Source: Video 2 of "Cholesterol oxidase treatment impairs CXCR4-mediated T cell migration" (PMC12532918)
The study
The authors treat human T cells with cholesterol oxidase (ChOx), an enzyme that oxidises cholesterol to cholestenone, and test what this does to the cell membrane, to the chemokine receptor CXCR4 and to responses to its ligand CXCL12.

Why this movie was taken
It is one of a pair comparing untreated (Video 1) and ChOx-treated (Video 2) Jurkat cells, a human CD4+ leukemia T cell line. The file order points to the treated one, but nothing in the frames states the treatment. Cells sit in a fibronectin-coated Ibidi µ-Slide chemotaxis chamber, with the CXCL12 gradient on top (50 nM in one reservoir). Treated cells received ChOx at 25 U/mL. Single panel, phase contrast, 10× objective, no fluorescent marker. Coloured dots and lines are trajectories of selected cells tracked in Fiji; no meaning is given for the individual colours. Recordings were made every 2 min for up to 20 h at 37 °C; the video plays at 15 frames/s. The real time span of this file is not stated, and there is no clock or scale bar.

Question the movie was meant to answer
How do the cells move in the CXCL12 gradient, in which direction, how far and how straight?

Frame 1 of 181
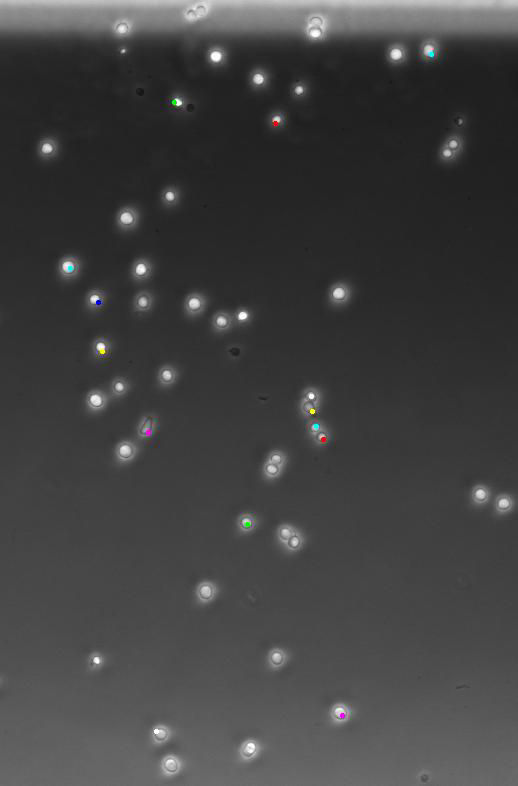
These are Jurkat cells, leukemic CD4+ T cells, settled on fibronectin beside a CXCL12 source at the top of the chamber. CXCL12 binds CXCR4, a Gi-coupled receptor. In T cells generally, stronger receptor signalling on the up-gradient side activates PI3K and Rac, so actin pushes out a leading edge there, while RhoA and myosin II contract a rear uropod. Integrins such as α4β1 and α5β1 provide grip on fibronectin. Membrane cholesterol supports CXCR4's conformation, its nanoscale clustering and its signalling, so ChOx, which converts cholesterol to cholestenone, could leave cells able to move but poor at sensing direction. This is probably the treated population, though the frame cannot confirm it.

At the start, the population is largely unpolarised: most cells are round and phase-bright with strong halos, as expected of thick, weakly spread cells. One tracked cell in the middle of the field is the clear exception, being flatter, darker and elongated, with its narrower end toward the source, so it has probably spread and polarised. Several cells sit in touching pairs, which could be recent daughters or simply adherent neighbours. The tracks are still single points, so neither motility nor directional bias can be judged yet.

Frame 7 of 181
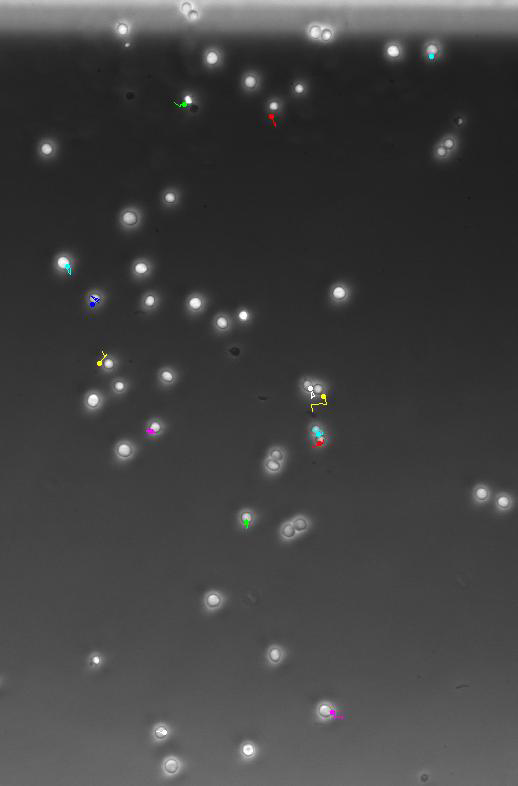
The cells are motile but not yet travelling: over six frames (about 12 min if each is one 2-min recording), most cells stay within roughly one cell diameter. Tracked cells disagree on direction, with one near the source moving up-gradient, one beside it moving sideways and one mid-field slipping away from the source. No shared bias is visible, though this is too early to judge CXCL12 sensing. Track markers often sit off the cells, so the finest zigzags are partly tracking error.

The elongated cell shortens and rounds up within two or three frames with little displacement, so its apparent polarity was transient rather than a stable leading edge. Probably its actin protrusion collapsed and cortical myosin tension pulled it in as integrin grip weakened.

Several touching pairs pivot, some by nearly a quarter turn, without separating. Their cell–cell contact evidently holds while their grip on fibronectin yields, consistent with weak adhesion; active crawling or passive drift could turn them.

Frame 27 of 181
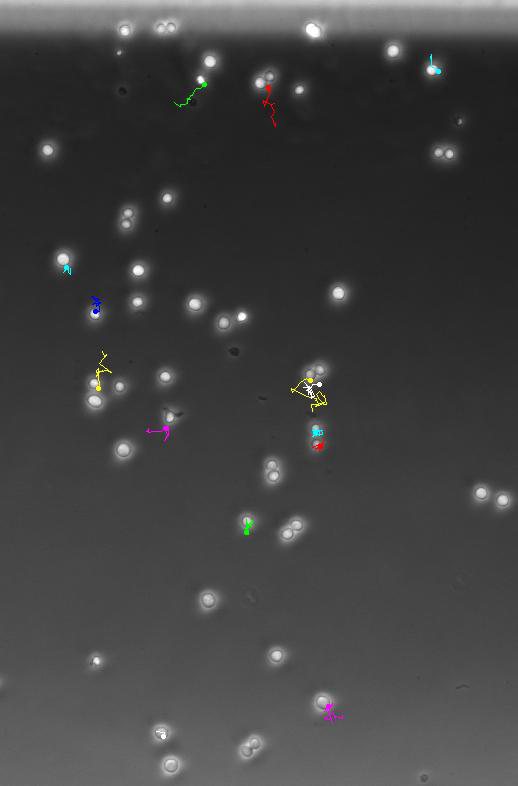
The population is proliferating as well as crawling. Two large round cells, one in the upper left and one near the chamber bottom, each pinch into two smaller touching cells within a few frames, as expected when an actomyosin ring cleaves a rounded mitotic cell. The daughters stay together, so some of the earlier pairs are probably siblings. Pairs also form by encounter: near the source, one tracked cell climbs the gradient until it touches a neighbour.

Motility is uneven and shows no shared bias. Beside the source, two tracked cells advance toward it, one of them obliquely, while another retreats; two left-hand cells also move away, and several merely jitter. The climbers keep their heading longest, so some cells may sense CXCL12, but random persistence would look similar.

One mid-field cell moves sideways and slightly up, then extends a thin, dark, flat protrusion by the last frame, probably an actin-driven lamella. Most others stay round, so polarisation remains rare and brief.

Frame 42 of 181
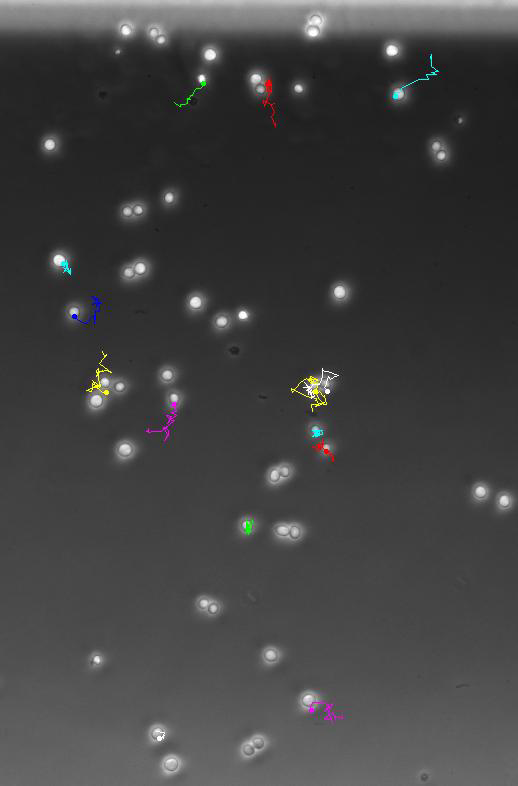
The cells still show motility without a shared CXCL12 bias. The most persistent run belongs to the cell already retreating near the source: it travels two to three cell diameters sideways and away. Meanwhile the two earlier climbers stall, one against its neighbour, which weakens the hint that climbing reflected CXCL12 sensing. A left-hand cell and one near the bottom move mainly sideways.

The mid-field cell's protrusion does bring net movement: the cell elongates toward the source, rounds up within a few frames and ends about one diameter higher. Presumably actin extends the front and myosin II retracts the rear, but the polarity is not sustained. An untracked cell also climbs, until it meets the cell above, and the new pair then pivots.

One more cell, in the lower mid-field, divides: it is single at frame 35 and two touching daughters at frame 36. At the source edge, by contrast, two cells that were already a pair overlap around frames 27–29 and then lie side by side again, so they rearrange without dividing. One mid-field pair partly separates, so contacts between cells are reversible. Up-gradient steps occur, but sideways and down-gradient ones are as evident.

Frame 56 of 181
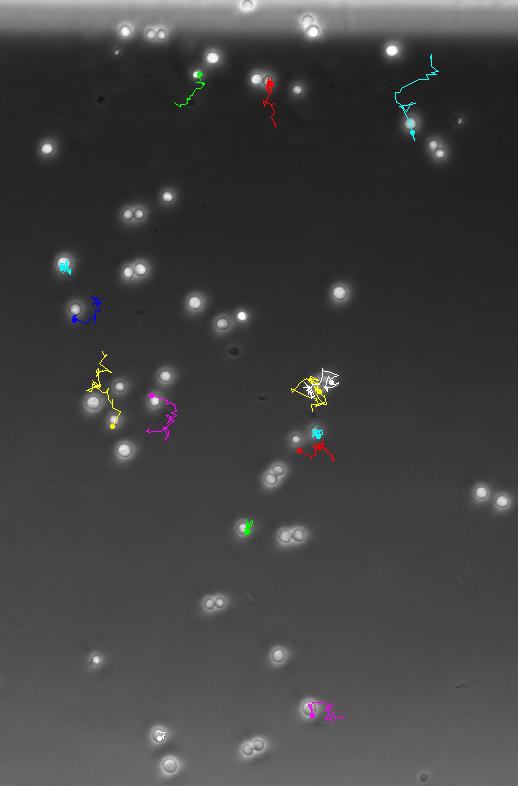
The cells are mostly breaking contact and moving sideways or down-gradient, so a common CXCL12 bias is still missing. The retreating cell near the source turns and goes roughly two diameters directly away from it, while the two climbers stay almost stalled. A left-hand cell slips from between two neighbours and moves down-gradient, mainly in the second half of the interval. In the lower mid-field, one cell passes around the down-gradient side of its neighbour, then leaves it sideways. The cell that had climbed after protruding nears the cell above, then moves about a diameter sideways.

These departures support weak, reversible adhesion between cells; other pairs stay joined and pivot, one turning and then turning back.

The movers remain nearly round, so they probably crawl with small, short-lived actin protrusions or blebs too fine to resolve at 10×. Locomotor machinery evidently works in these cells, but its direction is not visibly set by the gradient. Impaired CXCR4 sensing would fit, as would low intrinsic responsiveness or a shallow gradient.

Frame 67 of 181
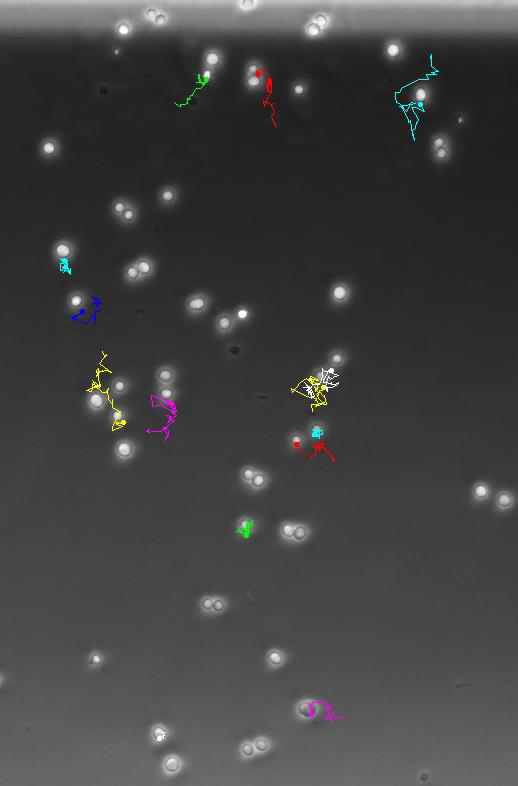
The mid-field and near-source cells make more up-gradient steps than before, but these look like re-orientations rather than a new shared response. The cell that had retreated from the source reverses and climbs one to two diameters, still ending well short of its starting height. This shows that the cell can repolarise, through CXCL12 sensing or simply random turning. A mid-field cell also climbs out of its cluster late in the interval, and two left-hand cells inch upward, while many neighbours stay put, which argues against bulk drift.

Contacts keep redirecting movement. The cell that had moved sideways swings back to touch the neighbour it left. Beside the source, one climber pivots around its partner by roughly a quarter turn. A lower mid-field pair turns even further while shifting about a diameter sideways, so its bond outlasts its grip on fibronectin.

One round cell becomes oval and stays so without a cleft; this could be early division or modest polarisation.

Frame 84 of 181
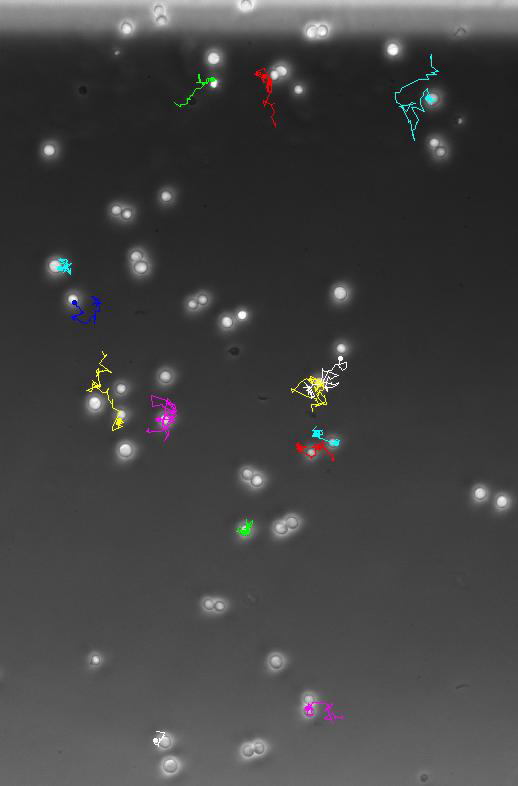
The population keeps dividing and reshuffling its contacts without gaining a CXCL12 bias. The oval cell in the left mid-field shows a cleft within about three frames, then becomes two smaller touching cells. Its earlier shape was therefore anaphase elongation rather than polarisation. A large cell near the bottom also resolves into a touching pair, probably another division.

Contacts stay reversible. One mid-field cell leaves its neighbour and drops more than a diameter down-gradient within three to six frames, then nearly stops, a burst-and-pause pattern suggesting brief protrusive polarity. Lower down, two neighbours separate and both shift sideways and slightly away from the source. By contrast, a left-hand pair pivots by about a quarter turn and stays joined.

Near the source, a climber and its partner move sideways together, and the cell that had reversed stops climbing. A left-hand cell that had inched upward now slips back. One mid-field cell still climbs slightly, but such mixed headings favour random re-orientation over sustained gradient sensing; they cannot identify ChOx as the cause.

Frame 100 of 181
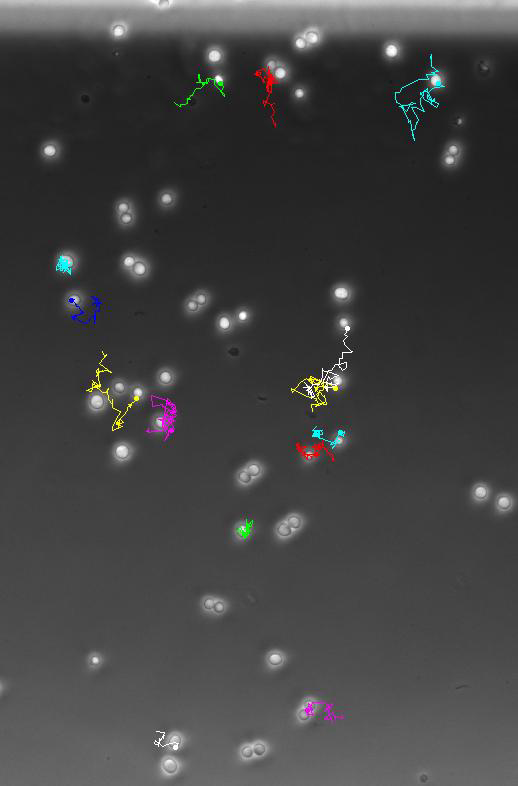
The cells make the clearest set of up-gradient steps so far, without becoming a uniformly directed population. The mid-field cell that earlier left its cluster pauses, then climbs one to two diameters, extending the most sustained up-gradient run among the tracked cells. The formerly retreating near-source cell also resumes climbing after a sideways detour, and a left-hand cell reverses to move obliquely upward, though both remain below their starting heights. CXCR4 may therefore still bias some cells through local PI3K–Rac signalling, but random turning with persistence could also produce these runs.

Other cells argue against a shared response or bulk flow: the climber's former neighbour and a cell near the bottom move sideways, a pair at the source edge shifts partly away, and many cells barely move.

Several pairs rotate while staying joined, one left-hand pair swinging back before turning again. Such fluctuating rotation fits weak, changing grip on fibronectin. No new division is clear.

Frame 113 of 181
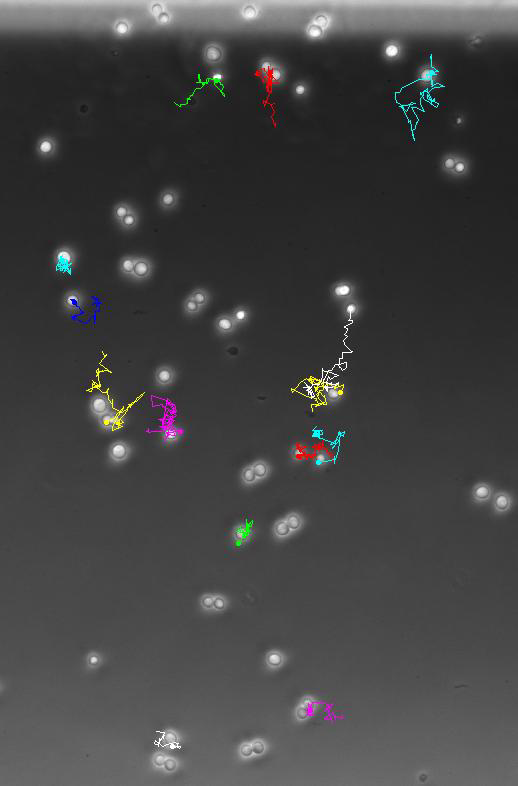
The cells still move individually, and contact with neighbours shapes their paths more visibly than the CXCL12 gradient does. The mid-field climber makes another up-gradient step and closes on the cell above it, extending the best run so far. Set against it, the left-hand cell that had turned upward reverses within about four frames, moves down-gradient and packs against two neighbours. A lower mid-field cell also descends by more than a diameter, then curves back toward the neighbour it had left. Opposite headings at similar distances from the source fit re-orientation of short-lived actin polarity better than shared CXCR4 guidance, although a weak bias cannot be excluded.

Proliferation continues: a round cell near the bottom becomes two touching cells between frames 104 and 107, and the daughters pivot without separating. The pair beneath the right-hand near-source cell swings back and forth. At the source edge, one pair turns while moving up-gradient as other cells enter from the source side, so traffic there goes both ways.

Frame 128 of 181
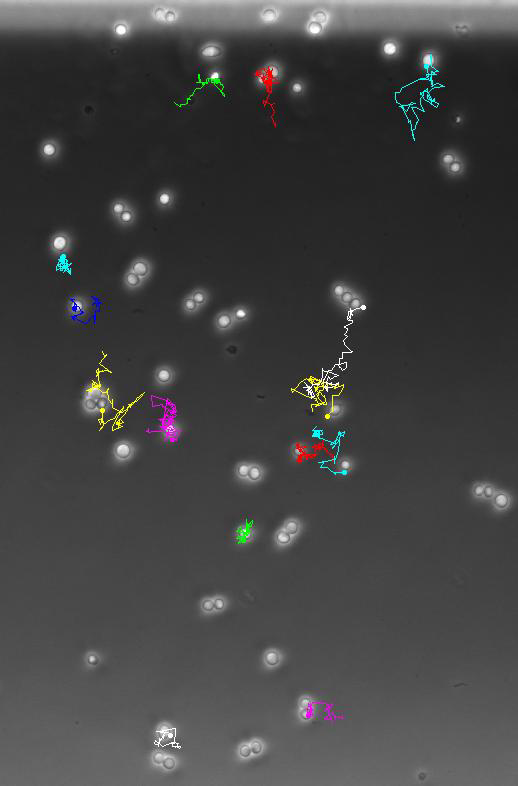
Proliferation now changes the population more clearly than migration does, with two divisions close together. The cell above the mid-field climber, elongated and very bright at the start, resolves into two touching cells within about two frames. Near the right edge, a round cell beside a neighbour indents at frame 122 and is two cells by frame 124, as expected when a contractile ring closes. The large cell beside the source turns oval late on, perhaps entering anaphase.

The left-hand cluster only looks as if it divides. Its two small cells stack into one bright, elongated shape around frames 117–119, then spread apart again beside the large cell, so three cells enter and three remain. Cell–cell adhesion probably lets them roll over one another while their grip on fibronectin is weak.

The climber's run ends as it meets the new daughters and shifts sideways, forming a row of three. Contact could stop it by anchoring it or suppressing its protrusion.

The near-source cell that had retreated climbs about a diameter, almost regaining its starting height, and a left-hand cell that had mostly jittered also steps upward. Yet a mid-field cell drops about a diameter and a lower neighbour moves off sideways. Weak CXCL12 guidance of a few cells remains possible, but a shared response still does not emerge.

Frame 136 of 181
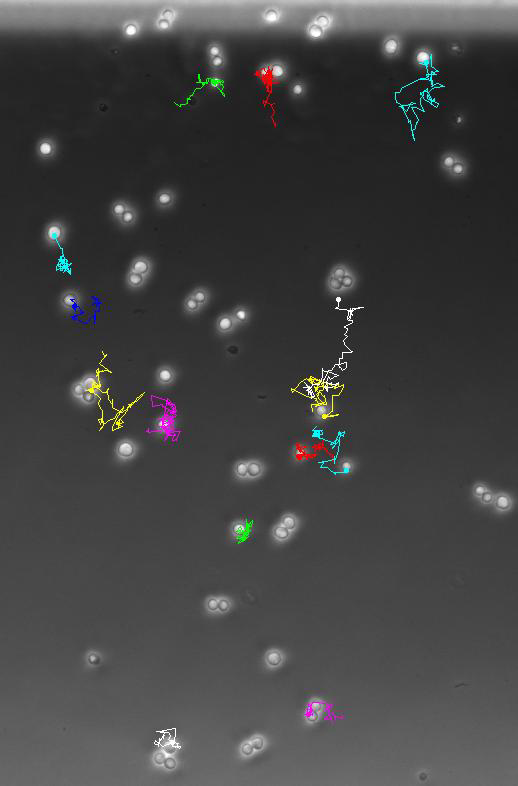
The large cell beside the source completes division: its oval body narrows at the middle and becomes two touching daughters within about four frames, confirming that the earlier elongation was anaphase. The new pair then swings until its axis points toward the source. The daughters stay together, so this is turning of a weakly anchored pair, not gradient-directed polarity.

Another cell is probably dying. A small, solitary cell toward the lower left, bright and still until now, loses its phase brightness on one side at frame 128, and the dark area persists and grows. Such a lasting loss of refractility suggests water entry through a failing membrane or a large bleb; no viability marker can decide.

In mid-field, the row containing the climber folds into a compact cluster within a few frames and inches up-gradient. Cell–cell adhesion probably pulls neighbours into more contact while fibronectin grip yields. The left-hand cluster also rearranges, shifting sideways and upward as a unit.

Single-cell headings remain mixed. One mid-field cell moves sideways by about a diameter, and a cell near the bottom appears to move down-gradient onto the pair below. The left-hand jittering cell steps up by less than a diameter; its longer track jump is partly the marker catching up. Local contacts still explain these movements better than a shared CXCL12 response.

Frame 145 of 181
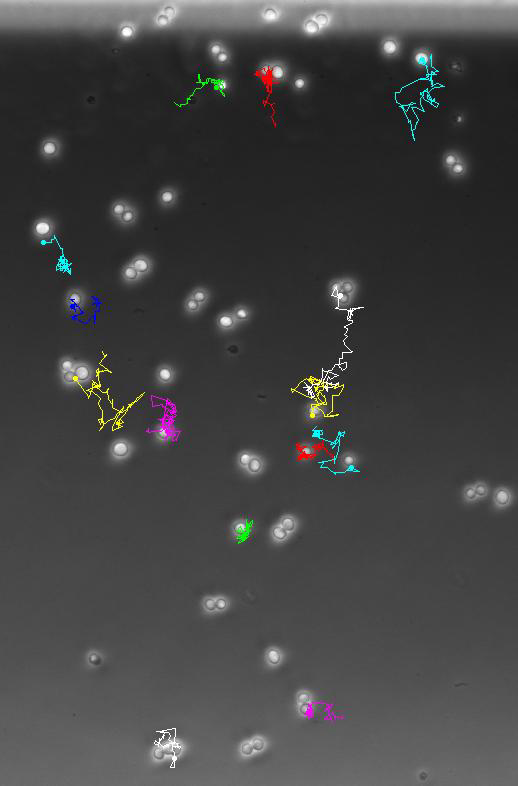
The cells now move more as small adherent groups than as individuals, and still without a shared CXCL12 bias. The left-hand cluster continues sideways and up-gradient by about a diameter while its members shift around one another. The mid-field cluster containing the climber instead slips back down-gradient, undoing its earlier small advance. Near the bottom, the cell that had descended onto a pair stays with it: the three line up along the gradient, then fold into a compact group lying across it. Cell–cell adhesion probably holds each group together while uncoordinated actin forces and weak fibronectin grip reshape it.

Several pairs pivot without separating, one tilting and swinging back within a few frames.

Single cells add little direction. The left-hand jittering cell briefly becomes oval, then rounder and brighter, as it shifts mainly sideways; it may be loosening its grip or rounding for mitosis. The near-source cell that had regained height now stalls. No new division is clear.

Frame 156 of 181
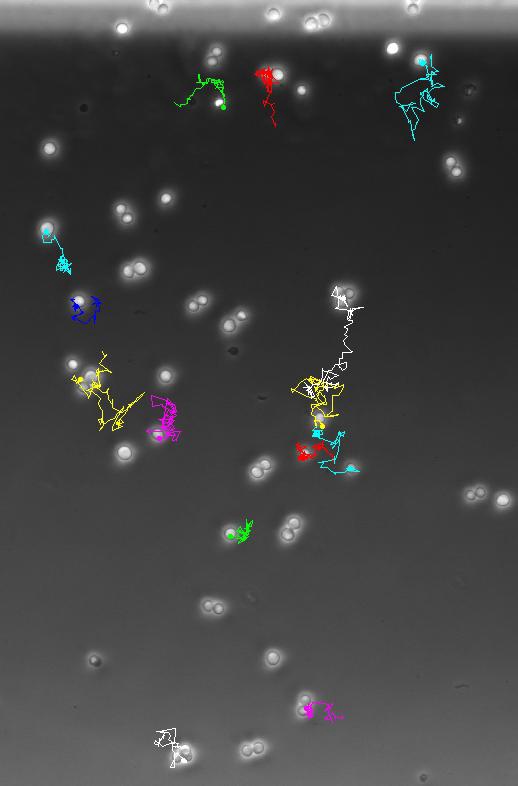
The cells keep loosening and remaking contacts, and one of the best earlier signs of gradient sensing now weakens. The tracked cell that first climbed obliquely beside the source, then stalled, moves about a diameter down-gradient, mostly in the second half of the interval. Its small, bright, round form shows no resolved leading edge. CXCL12 has evidently not locked its direction, although one reversal cannot show that CXCR4 signalling is defective.

The left-hand cluster, which had travelled as a unit, starts to open: one small cell separates late while the others stay together, so this adhesion is reversible too. The group near the bottom becomes more compact and shifts sideways by nearly a diameter. A lower mid-field pair turns about a quarter turn while staying joined, and a neighbouring single cell steps sideways.

The left-hand cell that had brightened dims again without dividing, favouring transient loosening from fibronectin over mitotic rounding. No new division is clear.

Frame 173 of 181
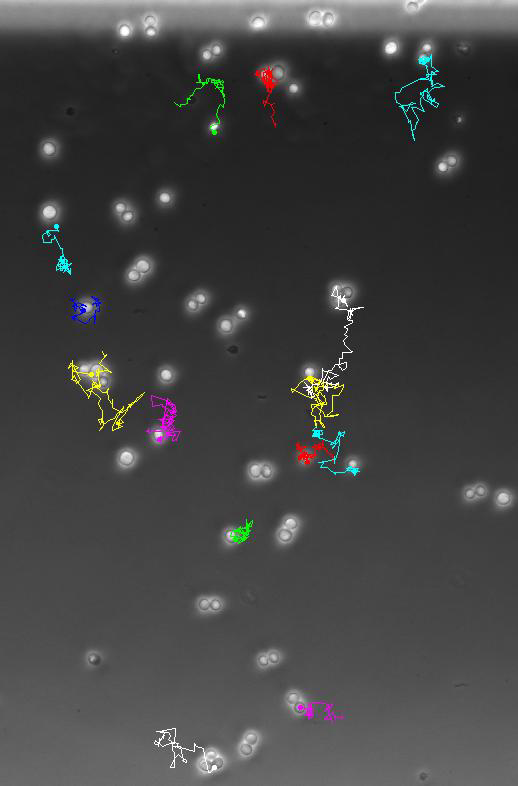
A mid-field cell makes one of the clearest up-gradient runs so far, but cells elsewhere still head in other directions. It climbs two to three diameters, mostly before frame 167, then slows. Its earlier track folds over much the same ground, so this could be CXCL12 sensing or a briefly persistent random run. The left-hand cell that had brightened also climbs about a diameter, brightening and dimming again without dividing. By contrast, the tracked cell beside the source keeps moving down-gradient for more than a diameter, and a pair enters the field from the source edge.

Proliferation continues late in the recording. The tracked near-source cell that had retreated, climbed back and stalled turns oval at frames 158–159 and is two touching daughters at frame 160, so its stall ran into mitosis. In the lower mid-field, another cell elongates and becomes two touching cells by frame 170.

Contacts keep remaking: the small cell that left the left-hand cluster stays apart, then rejoins it within about three frames. The group near the bottom shifts sideways by more than a diameter, and several pairs pivot without separating, again suggesting weak grip on fibronectin.

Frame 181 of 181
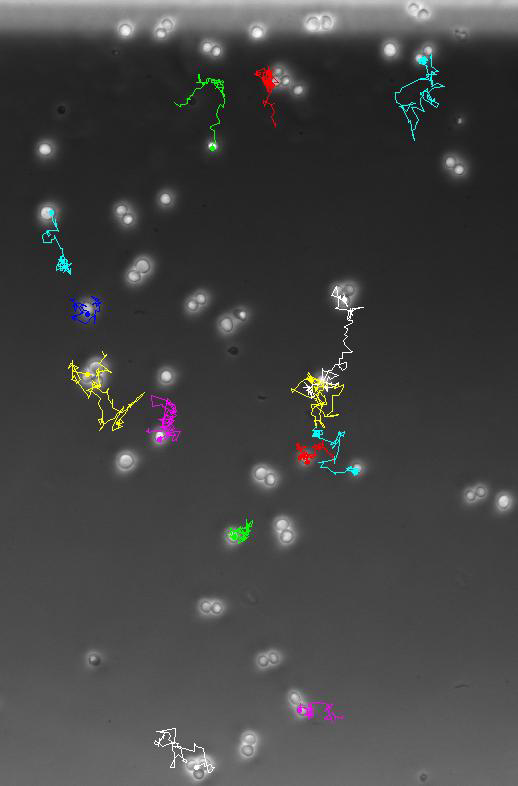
The Jurkat cells end the recording as they behaved throughout: dividing, weakly held to fibronectin and moving without a shared CXCL12 bias. The tracked cell beside the source goes about one more diameter down-gradient, and the recent mid-field climber stops, then shifts sideways and slightly back, so its run looks more like brief persistence than locked gradient sensing. The left-hand jittering cell hardly moves; its lengthening track is the marker catching up.

Beside the source, one large cell becomes two touching cells after frame 178, probably another division. The bottom group shifts sideways by up to a diameter, the left-hand cluster rearranges, and a right-hand pair turns about a quarter turn without separating.

Overall, most paths fold back on themselves. One mid-field cell nets several diameters up-gradient, but the near-source cell nets a retreat. Motility thus persists with poor directionality, consistent with cholesterol loss impairing CXCR4 sensing, though only comparison with untreated cells could show that.

